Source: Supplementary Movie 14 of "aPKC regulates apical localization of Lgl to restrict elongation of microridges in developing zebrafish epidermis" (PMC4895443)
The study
The authors examine how microridges, laterally long actin protrusions on the apical surface of the periderm (the outermost epidermal layer), are controlled in zebrafish embryos. They test the polarity regulators aPKC and Lgl, non-muscle myosin II and actin polymerization.

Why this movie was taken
It is the wild-type control for a comparison with embryos in which lgl1 is knocked down by morpholino (filmed separately). The embryo was injected with a LifeAct-TagRFP plasmid, so clones of periderm cells in the head epidermis carry the F-actin label; bright signal (shown in grey) is F-actin in microridges. Live confocal imaging of the anaesthetised embryo, 63x objective, one frame per 12 min, 36 frames, from 23 to 30 hours post fertilization. Single panel: a 100 x 75 pixel area cropped from Supplementary Video 13 and enlarged 3.2 times. No scale bar or clock is printed.

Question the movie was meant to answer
How do the number, shape, length and arrangement of microridges behave over these hours in wild-type periderm cells?

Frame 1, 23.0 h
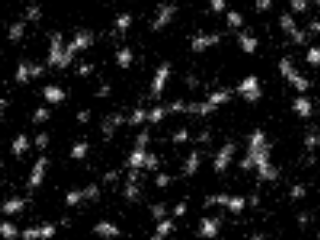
The periderm is the embryo's outermost epithelial layer, and its cells fold their apical membrane into microridges: low, laterally extended protrusions filled with an actin network, thought to help retain mucus and strengthen the surface (PMC6704121). LifeAct binds F-actin, so each bright patch marks filaments packed into a protrusion seen from above, with sparsely labelled membrane between. In later studies of fish periderm, ridges form when finger-like actin pegs coalesce, aided by actomyosin contraction of the apical cortex (PMC7535935). aPKC and Lgl typically antagonise each other in epithelial polarity, so they are plausible regulators of how far apical actin structures extend. This wild-type sequence sets the baseline against which loss of Lgl1 will be judged.

At 23 h the apical actin is still at an early, fragmented stage. Most protrusions are separate dots or short rods, pointing in varied directions with no shared alignment. A few are joined into branched or clumped patches, and an uneven row of dots and short segments crosses the middle of the field. The wider view from which this area is cropped (Supplementary Movie 13) places the whole field inside one periderm cell, away from its borders, so the row is not junctional actin and may be pegs lining up into a ridge. Beaded rods suggest, but do not yet show, assembly from smaller units.

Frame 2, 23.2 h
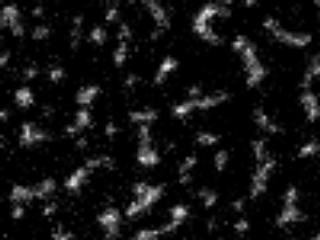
The periderm cell is remodelling its apical actin within 12 minutes, and more of it now lies in elongated protrusions. Toward one side of the field, where separate dots and short rods stood, F-actin now forms longer, curved ridges, including a C-shaped one and a continuous rod spanning roughly the gap between two earlier patches. This fits short protrusions joining end to end, though growth of individual rods by actin polymerization would look similar, and 12-minute sampling is too coarse to follow most protrusions.

Change is not all toward joining. The compact branched clump has given way to a thinner, irregular chain, and the opposite side still carries mostly dots and short pieces. The middle row has split into a smoother rod and a separate segment that now connects to a perpendicular arm, as expected if protrusions exchange connections. The ridges still share no common orientation.

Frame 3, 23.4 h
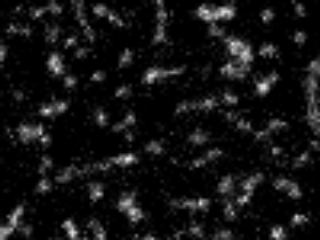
The periderm cell is still exchanging and reshaping its short actin protrusions, with no net move toward long ridges yet. The gain in elongated ridges noted at 23.2 h did not last: within 12 minutes the C-shaped ridge and the neighbouring long rod have given way to compact clumps and separate dots, and the T-shaped junction near the centre is gone, with only small pieces around its former position.

Elsewhere F-actin has become more continuous. Two segments at one edge of the field now form a nearly unbroken strand, and a longer beaded chain, bright at one end and faint along the rest, lies where a short rod and its fainter neighbour were. The uneven chain would fit pegs only loosely joined, their actin not yet merged into one core. Such connections are probably reversible at this stage, with actin turnover and cortical forces both making and breaking them, although protrusions drifting or being replaced between frames could look the same.

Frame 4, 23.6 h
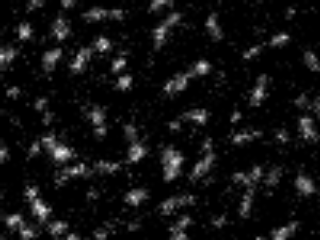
The periderm cell is breaking up its longest actin assemblies and rebuilding short rods, so the protrusions remain labile. The beaded chain noted at 23.4 h keeps roughly its place and direction but now has gaps: its bright end has become a compact spot with only a faint bridge to two dimmer segments. That supports the idea of loosely joined pegs whose actin had not merged into one core. The nearly unbroken strand at the edge has also been reduced to separate dots and short pieces, and the large clumps near it have given way to slim, spaced rods.

Joining continues elsewhere. Near the centre, a short rod now extends almost continuously to a neighbouring bright dot, and a bright elongated patch occupies formerly dark membrane beside the chain. Actin turnover and shifting cortical tension probably drive this exchange, but whole protrusions may also have moved between frames. Length gained in one place is still offset by losses in another.

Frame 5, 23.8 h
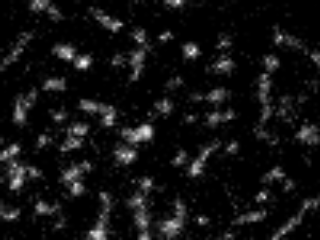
The balance in the periderm cell has tipped toward elongated protrusions, though many pegs remain. F-actin now forms several longer, slimmer structures, mostly toward the edges of the field: a thin, nearly continuous strand in one corner, a faint slender rod in the opposite one, and a beaded vertical chain with gaps and uneven brightness. Nearer the centre, two rods meet end to end at an angle, as expected if short protrusions join before their actin is straightened into one core. Compact dots and short rods still fill much of the space between, and the longer ones share no single direction.

Almost no protrusion can be matched confidently to one 12 minutes earlier. This weakens my earlier accounts of particular chains breaking or joining. The cell's outline hardly shifts over this interval in the wider view of the same embryo (Supplementary Movie 13), so drift of the whole cell is not the reason; fast actin turnover, or flow within the apical cortex, is more likely. The gain in length must persist before it counts as ridge maturation.

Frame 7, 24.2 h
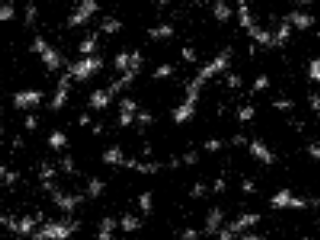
The periderm cell has assembled one distinctly long ridge while most of its apical actin remains in pegs. Right of centre, separate dots gave way within 12 minutes to two short rods lying nearly end to end. By 24.2 h a nearly continuous, gently bent ridge occupies about the same place and direction. That order is the best support so far for protrusions aligning and then merging their actin, with polymerization or cortical contraction probably closing the gap. Tracking is still uncertain: another rod lay close by at 24.0 h and is now gone, so it could have shifted into this position or contributed to the ridge.

Elsewhere, F-actin forms a faint, beaded arc of small units and a bent chain near one edge, both resembling incompletely joined pegs. The corner strand and vertical chain seen at 23.8 h have not persisted, so individual assemblies remain labile and overall maturation is not yet established.

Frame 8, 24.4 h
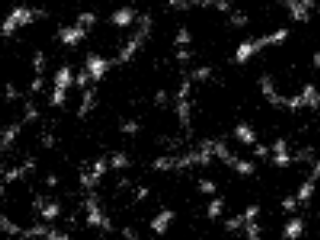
The periderm cell now carries several elongated actin assemblies, but none is clearly a ridge kept from 12 minutes ago. The long ridge right of centre has not held: separate dots and a short, faint beaded rod lie around its former place. It either came apart or moved, so the align-then-merge sequence I favoured at 24.2 h is weaker evidence than I suggested.

Other F-actin is arranged in chains: a curved one near one edge, a dim arched one below the centre, and a thin strand leading to a bright clump. A short ridge near the curved chain has two bright ends and a thinner bridge, as expected if two pegs are joining with little actin yet between them, although uneven filament density in a single protrusion would look the same.

Pegs remain common and orientations varied. The cell is probably making connections at more sites, but actin turnover or cortical movement still prevents any one assembly from being followed as a lasting ridge.

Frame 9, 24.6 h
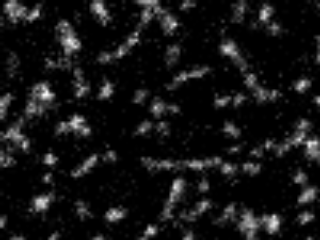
The periderm cell may now be keeping some of its actin connections while still exchanging others. Below the centre, the dim arched chain of 24.4 h has a likely successor: a straighter, more continuous beaded ridge over about the same span, with two separate dots beyond one end. Cortical tension could have pulled a loosely joined row of pegs into line as actin filled the gaps, but force is not measured here, and drift or new assembly could give the same result. The strand near the upper edge also keeps roughly its place and slant, though it now meets a branched junction instead of the bright clump.

Elsewhere, the two-ended ridge and the curved chain beside it have given way to one oblique chain, possibly by exchanging partners. On the opposite side, a three-armed cluster occupies formerly sparse membrane, and a short rod lies where small dots were grouped. Pegs remain abundant and orientations mixed, so these are candidates for persistence, not mature ridges.

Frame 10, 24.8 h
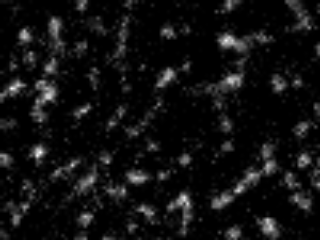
The periderm cell has again lost one long actin assembly and gained another, so ridge-like length is still short-lived at 24.8 h. The straight beaded ridge below the centre, which I proposed at 24.6 h as a lasting successor to the arched chain, has given way to separate pegs and one short rod, so that reading of persistence was too hopeful. The oblique chain on the opposite side of the field is now bright clumps with faint side arms, and the three-armed cluster is gone, with only a slim rod nearby.

Meanwhile, F-actin forms a nearly continuous slanted ridge, still lumpy along its length, where membrane was mostly bare. A beaded chain of similar slant lay nearby 12 minutes ago, so this may be that chain shifted and filled in with actin, or a fresh assembly of pegs. Actin turnover probably keeps these joins reversible, though cortical movement could also carry protrusions away. Pegs still predominate, without shared alignment.

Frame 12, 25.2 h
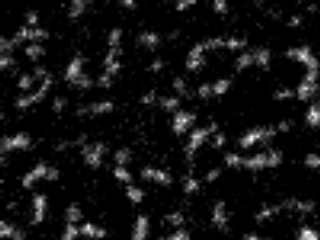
The periderm cell is putting more of its apical actin into short, curved ridges, although individual ridges still turn over quickly. The slanted ridge of 24.8 h was already gone 12 minutes later; a long arched ridge and a branched chain then appeared on that side of the field, and neither is recognisable now. Even so, elongated forms were common in both recent frames. At 25.2 h, F-actin forms a beaded arch, a thick hooked ridge near one edge, a thin smooth arc on the opposite side and two ridges lying nearly side by side.

One slanted strand in the upper left keeps roughly its place across all three time points, lengthening and then becoming shorter and lumpier, so it may be a connection that survives remodelling. Curved, beaded outlines suggest that pegs are joining before cortical tension or actin bundling straightens them, but neither process is measured here. Dots and rods remain numerous, the paired ridges show only local alignment, and drift could still account for some replacements.

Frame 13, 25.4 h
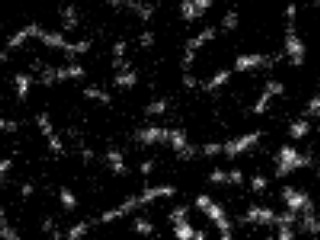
The periderm cell has built two distinctly long ridges within 12 minutes while dismantling others, so length is rising locally without general stability. Below the centre, F-actin forms a slim, nearly continuous slanted ridge where only scattered pegs and rods lay before. Its narrow, fairly even outline suggests actin more fully joined along the core than in the beaded chains, though 12-minute sampling cannot tell peg fusion from elongation or from a ridge carried in by cortical movement.

In the upper left, a longer, bent ridge now runs from where a short beaded chain lay near the corner into membrane that held only scattered signal. That chain has probably lengthened by gaining neighbours, the bend perhaps marking where two segments met. The strand that had kept its place since 24.8 h is a different structure, closer to the centre; it is now a broken column of dim dots and a short clump, so that connection is coming apart.

The paired ridges have not lasted: a slanted rod lies near the former upper one, and separate pegs lie below it. The hooked ridge and smooth arc are also gone, and clumps and dots remain common.

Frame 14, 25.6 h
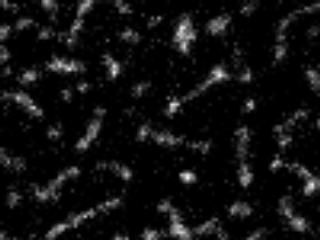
The periderm cell is shifting more apical actin from compact clumps into chains and slim ridges, and one long ridge may have survived the interval. The slanted ridge below the centre has a likely successor of similar slant and length, displaced toward the lower left. Structures elsewhere move less, so uniform drift does not fully explain it, and reassembly remains possible.

Near the centre, a slim bridge of F-actin now runs from a bright clump, close to where a short rod lay, to a separate peg. This fits a rod reaching or being drawn to a neighbouring peg, with the actin thinnest at the new join. On the right, the large clump and nearby slanted rod have given way to a vertical beaded chain, a curved chain and a faint branched one, probably through fresh partnering.

The bent upper-left ridge is gone after one interval, replaced by a thick short rod and separate pieces. Closer to the centre, only a compact clump is left near the strand that had held its place from 24.8 to 25.2 h, so that connection lasted about half an hour before it failed.

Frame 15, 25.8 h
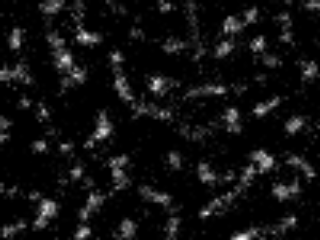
The periderm cell is still trading connections: several elongated actin assemblies have been lost while others formed elsewhere, leaving no clear net gain in ridge length. The slim bridge near the centre did not last. A shorter, smoother ridge, bright at one end and tapering at the other, now lies nearby at a shallower angle, with a separate peg beyond its thin end. The join may have failed at its weakest point, leaving a shortened, rotated remnant, but a newly formed rod would look the same.

Toward the lower right, F-actin forms a long, beaded slanted chain running from a bright clump across formerly sparse membrane, and left of centre a bent chain links several segments. Both look like incompletely merged pegs. The lower-left slanted ridge, which I thought might have survived to 25.6 h, has given way to clumps and short rods, so it was not a stable ridge, unless cortical movement carried it away. Pegs remain abundant, without common alignment.

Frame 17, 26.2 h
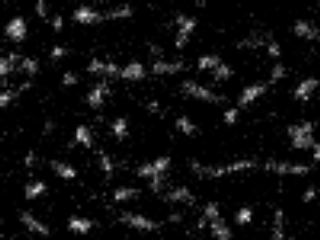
The periderm cell has laid much of its actin on one side into a long, nearly straight line, while its pegs elsewhere stay mostly separate. Toward the lower right, the slanted chain of 25.8 h was gone by 26.0 h, leaving a shorter chain, a clump and a short rod. By 26.2 h a slim, beaded ridge lies there with a second segment almost end to end, a gap between them. The second segment may be the earlier rod. The gap fits two ridges about to join, but a ridge splitting would look the same.

Left of centre, a curved chain present at 26.0 h has probably broken up, leaving a bright clump and a small piece along roughly its course with only scattered signal between, as if actin thinned at a weak join. Above, three or four thick units line up in a row, still separated. The tapering central ridge of 25.8 h has a likely successor: a thin, straighter ridge of somewhat greater length lay almost in its place at 26.0 h, bent at one end toward a bright peg, and a shorter, tilted rod lies close by at 26.2 h. Some ridges may therefore outlast one interval while changing length and angle.

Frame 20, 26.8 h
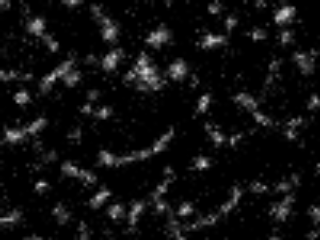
The periderm cell has now joined a row of separate pegs into one long, curved ridge, the clearest case of end-to-end assembly since 24.2 h. At 26.6 h, a clump and several short units lay in a bowed line left of and below the centre, separated by gaps. By 26.8 h, a nearly continuous F-actin ridge follows almost the same curve, thick at one end and slim through the middle. Actin polymerization or cortical contraction probably closed the gaps, though neither is measured here and one interval cannot exclude replacement.

A second, beaded curved chain toward the lower right lies roughly where bulky clumps stood 12 minutes earlier, possibly the same process with its actin less merged. The two-part line of 26.2 h did not become a lasting ridge: it tilted and was still segmented at 26.4 h, then had no clear successor. Pegs still dominate the upper part of the field, so maturation remains local, and the new ridge's persistence is untested.

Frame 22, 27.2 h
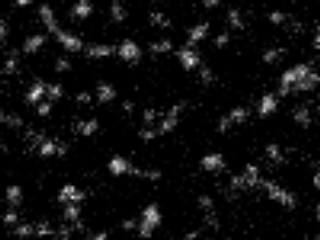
The periderm cell has again lost its best ridge, so joining end to end does not yet make a lasting structure. The long curved ridge of 26.8 h did not survive 12 minutes: by 27.0 h a bright clump lay near its former middle, with only a faint, thin arc of F-actin reaching a second clump. By 27.2 h even that arrangement had given way to a short beaded rod and, below it, a clump with a thin tail. The ridge's actin may have gathered into clumps as weak joins failed, but cortical movement could have replaced it, so my 26.8 h case for assembly is weaker than it looked.

Meanwhile, in the upper left, a bent ridge, a short segment and a thick peg now lie almost end to end where rods and pegs were scattered. On the right, a rod, a peg and a large clump form a broken line. Both could be precursors of longer ridges or fragments of them. Pegs still predominate.

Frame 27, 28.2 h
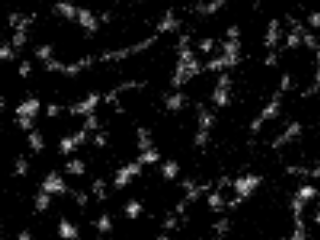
The periderm cell is dividing: it takes its microridges apart, rebuilds pegs, and by 28.2 h is already pinching in two. The broken lines I flagged at 27.2 h as possible precursors did not merge; both were gone 12 minutes later. By 27.8 h F-actin was reduced to scattered dots and a few rods, with roughly half as many protrusions as before, and pegs and short rods were more numerous again at 28.0 h. In the wider view of the same embryo (Supplementary Movie 13), the loss covers the whole cell while its neighbour keeps its pegs, so focus is not the cause. No furrow is visible at 28.0 h; at 28.2 h a dense actin band crosses a narrowed waist below this field. Other zebrafish skin cells likewise reduce their microridges to sparse foci just before furrowing, then form dots and longer ridges as the furrow closes (PMC4309568).

At 28.2 h, a gently bent F-actin ridge with one small gap, the longest slim one yet, crosses the upper left, where membrane was mostly bare 12 minutes before. Below it, a thin strand runs roughly parallel, as do two slanted rods on the right, so alignment is local. Rapid reassembly from pegs during cytokinesis probably builds these ridges, although no intermediate was caught and the dividing cell's surface also moved.

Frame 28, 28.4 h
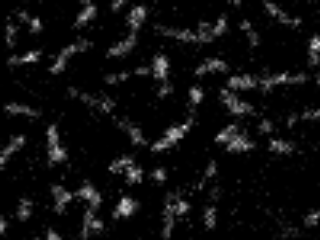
Peg-to-ridge reassembly continues in this part of the dividing periderm cell, which now holds more of its apical actin in rods and chains of intermediate length, while isolated round pegs are fewer, especially in the upper half. Outside this field the furrow has closed from a wide band to a compact, intensely actin-rich focus (Supplementary Movie 13), so the field now lies in one forming daughter. The gain is spread over many protrusions: the long bent ridge of 28.2 h and the thin strand below it are gone, replaced by several shorter oblique rods and broken chains, so that ridge was no more durable than earlier ones.

Several units lie end to end. On the right, a thick segment and a slimmer rod form a nearly straight line with a small gap. Near the centre, a thick oblique ridge sends a faint F-actin trail toward a bright peg, and a faint diagonal row of segments lies to its left. These fit pegs partly joined by thin actin, although separating pieces would look alike. Ridges still point in mixed directions, and clumps persist below. Almost no protrusion is traceable across the interval; as the cell is changing shape during cytokinesis, surface movement as well as turnover probably contributes.

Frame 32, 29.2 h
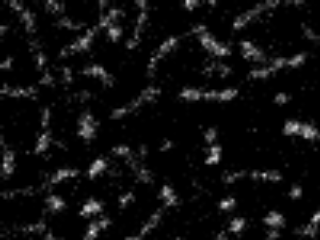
The newly separating daughter cell goes through the strongest burst of ridge elongation so far, then partly reverses it. In the wider view (Supplementary Movie 13) the furrow is already a tight actin focus throughout this interval, so the burst belongs to late cytokinesis, when zebrafish periderm pegs are known to reassemble into ridges (PMC7535935). Near the centre, the faint F-actin trail of 28.4 h had a likely successor at 28.6 h, a beaded chain linking a peg to a slim oblique ridge, which supports joining. Mean protrusion length peaked then, and by 28.8 h the upper half held long, smooth ridges: a deep U-shaped one with a roughly parallel neighbour, and a broad curve on the right. At 29.0 h a bowl-shaped ridge on the left lay almost where a shallower curve ran at 28.8 h, and faint remnants marked the right-hand curve. None is clearly retained at 29.2 h, when an arch tapering to a thin bridge and a straight, segmented ridge are prominent.

Below and to the right, the cell keeps mainly compact pegs. One clump stays in nearly the same place from 28.8 to 29.2 h while changing shape, so wholesale membrane drift is a weaker explanation there. Joining may be locally regulated, probably by differences in actin assembly or cortical tension, although neither is measured.

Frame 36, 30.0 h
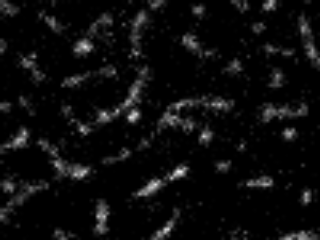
The daughter cell finally keeps a long ridge: one curved F-actin ridge in the upper left-centre can be followed from 29.4 to 30.0 h, with its place and hooked shape largely retained. At 29.2 h an arch's descending limb and a separate oblique ridge lay close to its later course, so it may have formed by joining them. By 30.0 h a gap divides its upper and lower parts, while its lower end continues into beaded clumps. It is therefore still being remodelled, probably through actin turnover at weak joins. Its persistence makes drift a poor explanation for the losses around it.

On the lower left, a row of separate pieces at 29.2 h became a long beaded line at 29.4 h, as expected of end-to-end joining. Its bright clump and far half were lost within 12 minutes, but a strand like its near half probably remains to 30.0 h, shifting slightly with its surroundings. The pattern changes less between the last two frames than between any earlier pair, so turnover is slowing as the furrow narrows further (Supplementary Movie 13). A forked arch now occupies the centre, and pegs remain common on the right. Compared with 23 h, the cell now forms somewhat longer, more continuous ridges, but maturation is patchy and their orientations remain mixed.

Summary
Periderm cells pattern their apical surface with actin-filled protrusions. LifeAct showed short pegs and rods linking into microridges while other connections were lost, so net length reflects a balance between joining and breakdown. From 23.0 to about 27.4 h this balance gave no lasting gain: longer assemblies formed (24.2, 25.4 and 26.8 h), often beaded, as expected of pegs joining end to end, but most had no recognisable successor 12 minutes later. The cell then divided. Its ridges dissolved to sparse foci by 27.8 h, pegs returned at 28.0 h, and by 28.2 h a furrow, outside this field but plain in Supplementary Movie 13, was pinching the cell. Long, smooth ridges appeared at 28.6 to 28.8 h in the daughter that occupies the field and were partly reversed by 29.2 h. One hooked ridge could be followed from 29.4 to 30.0 h. The same order of dissolution, dots and ridges has been reported around cytokinesis in other zebrafish skin cells (PMC4309568). Actin turnover and cortical tension probably drive the exchange, but neither was measured.

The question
The movie answers partly. In wild type, protrusions change from mainly dots and short rods (23.0 h) to a mixture of pegs, rods and longer, curved, sometimes forked ridges (30.0 h). Mean length shows no steady rise before division and ends about 5 to 20% above the first hour, depending on how faint bridges are counted; protrusions are slightly fewer. Much of the contrast between start and end therefore follows ridge reassembly during cytokinesis, so it should not be read as simple maturation with age or compared with a knockdown cell that does not divide. Orientations stay mixed, with only brief local parallel alignment. Most individual fates are untraceable at 12-minute intervals, although the pattern became more persistent after 29 h. The movie alone cannot show what Lgl1 contributes; that needs the knockdown, matched for division.

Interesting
First, many ridges are beaded with thin bridges. These may be weak, reversible joins where actin has not merged into one core. I am moderately confident of the beading and less so of its cause. Imaging every few seconds with a membrane label, plus photoconvertible actin, could separate joining from growth and replacement.

Second, from 29.4 h protrusions are longer in the left half of the field than in the right, where pegs persist. The whole field lies in one daughter cell, so this is a difference within a cell. Across the daughter as a whole, protrusion length showed no consistent gradient with distance from the furrow, so a simple effect of the furrow is not supported. Actin assembly or cortical tension may differ locally; confidence is low. A myosin reporter and local laser cuts would test this.

Third, the loss at 27.8 h and the burst at 28.8 h coincide with division, which is well supported here, though this is one cell. Entry into mitosis probably dismantles the apical actin, and cytokinesis then offers a synchronised restart. Whether the longer, more persistent ridges afterwards come from altered cortical tension, a smaller apical surface or the cell-cycle stage is open. Imaging dividing and non-dividing neighbours with myosin and membrane markers, and blocking mitotic entry, could separate these.

